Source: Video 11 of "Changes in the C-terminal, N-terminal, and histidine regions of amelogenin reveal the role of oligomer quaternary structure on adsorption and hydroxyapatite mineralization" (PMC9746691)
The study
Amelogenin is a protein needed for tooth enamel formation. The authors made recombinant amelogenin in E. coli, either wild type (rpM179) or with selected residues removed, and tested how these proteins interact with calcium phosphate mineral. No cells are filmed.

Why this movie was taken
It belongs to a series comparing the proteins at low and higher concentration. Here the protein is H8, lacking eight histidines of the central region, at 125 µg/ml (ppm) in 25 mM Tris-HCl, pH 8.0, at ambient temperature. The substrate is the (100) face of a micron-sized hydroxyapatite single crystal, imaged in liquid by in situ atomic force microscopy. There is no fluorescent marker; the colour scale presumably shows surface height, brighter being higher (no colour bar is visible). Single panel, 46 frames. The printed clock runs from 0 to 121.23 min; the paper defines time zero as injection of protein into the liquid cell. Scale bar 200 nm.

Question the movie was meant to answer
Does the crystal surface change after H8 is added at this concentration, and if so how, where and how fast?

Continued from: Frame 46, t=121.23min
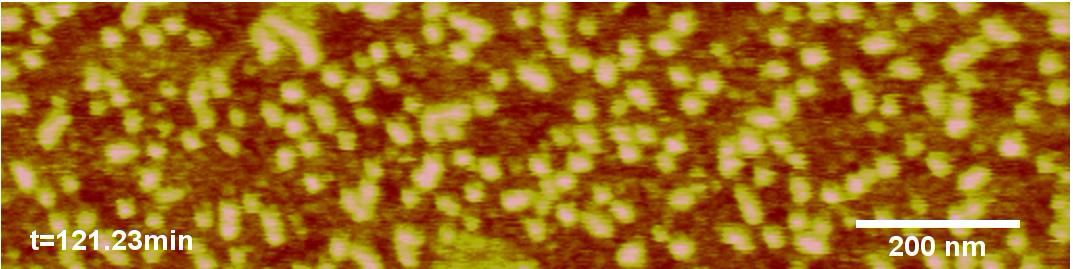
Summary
H8 probably coats the mineral within minutes, then builds a second layer by protein–protein contact. At 0 min the crystal face shows shallow pits and a few taller patches. By 2.15 min a dense film of grains, roughly 10–20 nm wide, covers almost all of it; it evens out by about 8 min and follows the relief, so the pits stay low.

From about 18.5 min, taller particles, mostly 20–35 nm across, appear on this film and keep accumulating to the end: about 15 at 31 min, 50 at 47 min, 90 at 69 min, 140 at 85 min, 165 at 102 min and 190 at 121 min. The rise is near two per minute until about 102 min, then slower, with a pause around 106–114 min. Most particles stay where they settle: about nine in ten of those present at 69 min still have one at the same site at 121 min. What changes is contact and outline. Oligomers link into pairs, rods and branched clusters and often open again within minutes, which suggests weak bonds between units held by the film, although changes in tip sharpness, notably at 105.80 min, make some links appear or vanish. Protein is the likeliest material, but height cannot exclude some mineral.

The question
Yes, the surface changes, in two phases. A film covers nearly the whole face by 2.15 min (compare 0 and 15.02 min). Raised particles then accumulate across the terrace from about 18.5 min (31.40, 54.65, 85.32, 105.80 and 121.23 min), about half to two-thirds as densely over the former pits. The movie answers whether, where and how fast clearly, except that the first minutes have too few scans to time adsorption. It answers how only partly: it cannot separate protein from mineral, or arrival from rearrangement.

The companion movies help. H8 at 15.6 and 31 ppm forms a film but almost no raised layer (88 and 95 min), and at 63 ppm a sparser, later one, so the second layer depends on protein concentration. Wild type at 125 ppm shows only a few raised particles by 122 min, whereas H3 at 125 ppm also accumulates many. These single runs lack visible height scales, so the comparison is of presence and trend.

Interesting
1. Units stay, links change. Most second-layer particles keep their sites while neighbouring contacts open and close; a short rod at the left and a bent assembly on the upper taller patch are recognisable from about 80 min to the end. Each unit is probably anchored separately to the film. Fairly sure of the persistence, less sure that every opening is real, because tip sharpness varies. Test by repeat runs with gentler scanning and tip checks.

2. Growth by number more than size, without recruitment. Typical width at half height stays near 18–23 nm while numbers rise more than tenfold, and newcomers lie no closer to existing particles than chance predicts. This suggests oligomers of a preferred size landing independently. Moderately sure, since very close neighbours cannot be resolved. Test by measuring heights with sharper tips and solution oligomer size by light scattering; rinsing with protein-free buffer would show whether particles detach.

3. Pits that resist the second layer. The central gap is only the clearest case: drift-corrected original pits stay low throughout, and most gain few raised particles. The sunken film may bind oligomers poorly, or the tip may miss units in hollows. Moderately sure, since one or two pits fill like the terrace. Test by mapping many pits before and after injection, and by digesting the protein afterwards.

